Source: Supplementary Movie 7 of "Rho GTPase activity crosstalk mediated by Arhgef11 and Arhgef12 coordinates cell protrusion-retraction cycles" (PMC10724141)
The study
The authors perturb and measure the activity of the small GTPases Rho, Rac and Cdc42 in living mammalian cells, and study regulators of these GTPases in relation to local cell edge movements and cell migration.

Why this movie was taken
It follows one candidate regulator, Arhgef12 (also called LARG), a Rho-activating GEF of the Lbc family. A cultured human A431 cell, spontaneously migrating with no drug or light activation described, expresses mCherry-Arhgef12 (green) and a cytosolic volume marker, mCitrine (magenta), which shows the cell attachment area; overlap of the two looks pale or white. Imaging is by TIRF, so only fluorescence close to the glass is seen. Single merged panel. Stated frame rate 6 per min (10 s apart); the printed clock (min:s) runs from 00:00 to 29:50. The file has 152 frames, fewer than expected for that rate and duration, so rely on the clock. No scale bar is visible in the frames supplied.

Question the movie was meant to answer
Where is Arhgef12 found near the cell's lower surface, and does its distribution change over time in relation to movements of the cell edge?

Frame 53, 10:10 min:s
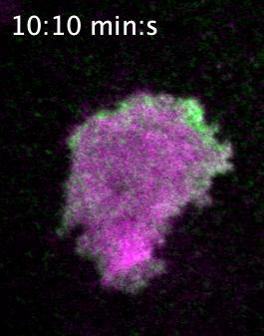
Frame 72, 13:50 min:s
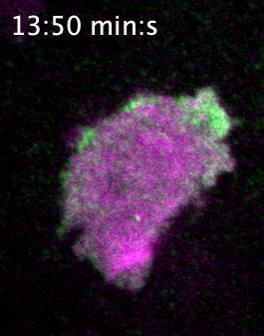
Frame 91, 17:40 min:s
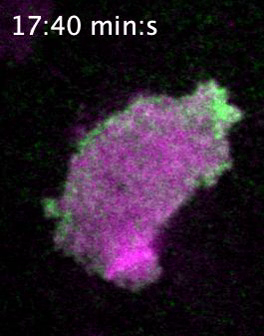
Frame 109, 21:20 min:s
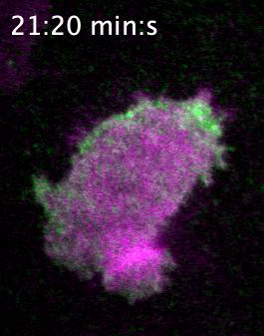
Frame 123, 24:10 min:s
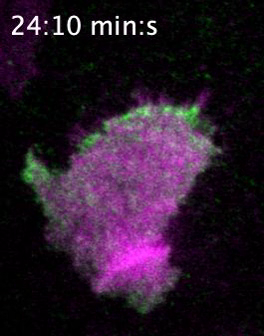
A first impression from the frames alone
One edge site runs a full Arhgef12 cycle: it fills while growing, thins, condenses again on the stalled edge, then retracts. Seen: Arhgef12 brightens on the advancing shoulder (frames 48-57), fills the lobe (61-70), thins and spreads (74-82), condenses on a nearly still edge (87-95), then shrinks to a compact patch as the lobe collapses (104-130). Measured in the summary: enrichment follows protrusion by about 3 min, and enriched edges tend to retract 4-8 min later, with near-zero correlation at the same moment. Inference: Arhgef12 may be a delayed negative feedback, recruited by protrusion or new cortex and later ending it through Rho-myosin tension. The two-step rise (diffuse filling, then edge condensation) suggests two binding states, only the second of which may be contractile. Alternatively, the lobe retracts for other reasons and the GEF is concentrated passively as the membrane area shrinks, although condensation began before shrinkage.

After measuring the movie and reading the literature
Arhgef12 fills a growing lobe, then leaves
In one lobe of one cell, a Rho-activating protein builds up during growth, is brightest around the turn to retraction and fades as the lobe collapses; the authors already printed this lobe as their example, and a distinct second build-up step did not repeat at other sites.

The first reader described one lobe passing through a whole Arhgef12 cycle. The decisive tests, a membrane marker, Rho or myosin in the same lobe and more Arhgef12 cells, cannot be run on these movies. So the cause of retraction is untested here.

What is seen, in one lobe of one cell, is growth to 16.7 min and then collapse. Arhgef12 in its brightest part rises from 1.9 to 2.9 times the core level during growth, peaks at 3.3 at 19 min and falls to 2.0 by 24 min, while the cytosolic marker stays nearly flat. Saturation and repeated frames are excluded.

The two-step part is weak. The intermediate dip is about 4% and depends on the measure. The second rise, 19%, begins as the edge stalls, but most of it comes after shrinkage has begun, while the lobe's total excess grows only 8%. Counting other turns from protrusion to retraction, dip-then-rise occurred in 0 of 7 in this cell and 0 of 13 in the Arhgef11 cell, and signal peaked after the stop in 0 of 7 and 6 of 13. This band measure does not resolve the dip in the lobe itself, so it limits the claim without excluding it. At 5 of 7 Arhgef12 turns the protein was already falling before the stop.

Along the edge, Arhgef12 lags protrusion by 1-2 min, and Arhgef11 does so in its one movie. Prediction of retraction 4-8 min later is not seen within sites; it appears only on pooling sites and reverses in the Arhgef11 cell. Rac and Rho movies gave the expected relations with the box method.

The paper already has this finding: Fig. 5c prints this lobe and its kymograph, matched by mine. It reports the lag, Rac-driven recruitment, a PH requirement, knockdown and overexpression effects on cycle length, and the same negative feedback. Supplementary Fig. 5b adds a caution: against a membrane marker, the Arhgef12 curve (n=14) is broad and highest near zero shift, without the clear 210 s delay. Delay and late brightening may thus partly reflect membrane amount, although average enrichment over membrane remains.

What is left is the uncommented change from filling to rim in a single lobe. I score the finding as in the source paper, with low interest.

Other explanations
1. Passive concentration or membrane geometry (about 65% for the second rise). For: total excess changes +8% while area falls and density rises; half-rise follows the area peak; the delay is not clear with the CAAX control. Against: edge signal is already modestly up at maximum area (2.74 to 3.00); enrichment over CAAX remains 20-40% on average, so not all enrichment is membrane. Deciding test, not possible here: a membrane marker in the same lobe.

2. Two binding states, the second contractile (about 5%). For: diffuse filling on the rise and a bright rim on the descent, by eye. Against: 0 of 7 and 0 of 13 dip-then-rise (weak test); dip about 4% and measure-dependent. The actin-linked biphasic recruitment in the paper is Arhgef11's; Arhgef12 depends on PH.

3. Tension recruits LARG late (about 10%). For: PMC11378911 cites tension on adhesions as recruiting LARG. Against: no adhesion or tension signal; no post-stop peak at any of 7 turns in the band measure.

4. Thickness, focus or bleaching (under 5%). Against: flat marker, local rise.

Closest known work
PMC10724141 (source, opened) is the nearest: same lobe, same cycle, lag and feedback proposal. Left over: only the uncommented change from filling to rim in one lobe.
PMC11378911 (passages opened): Rho rises before retraction onset and peaks about 2 min after it in endothelial cells, with myosin as slow negative feedback. Differs: Rho, not Arhgef12; LARG mentioned only as tension-recruited.
PMC8942371 (passages opened): Rac1 nadirs and peaks limit protrusion and retraction; RhoA-GTP precedes retraction. Differs: no Arhgef12 imaging found in the passages read.
PMC12113259 (abstract only): optogenetic RhoA-GEF recruitment causes retraction or protrusion by basal level. Differs: forced recruitment.
PMC4766498 (abstract only): GTPase timing over edge cycles. Differs: GTPases rather than a GEF.

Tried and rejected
Duplicates and saturation; core normalisation; cytosolic marker as control. Loose mask replaced by a stricter one; a check printed no numbers and was rerun as; a check crashed and was replaced by a check. Pooled GEF-before-retraction correlation rejected (absent within sites, reversed in Arhgef11). Two-step reading tested across turns in both GEF movies: 0 of 7 and 0 of 13, limited because the band average does not resolve the dip in the index lobe. Cannot be run: membrane marker, Rho or myosin with Arhgef12, GEF-dead mutant, more Arhgef12 cells. Five literature searches found no separate report of a two-step Arhgef12 rise.

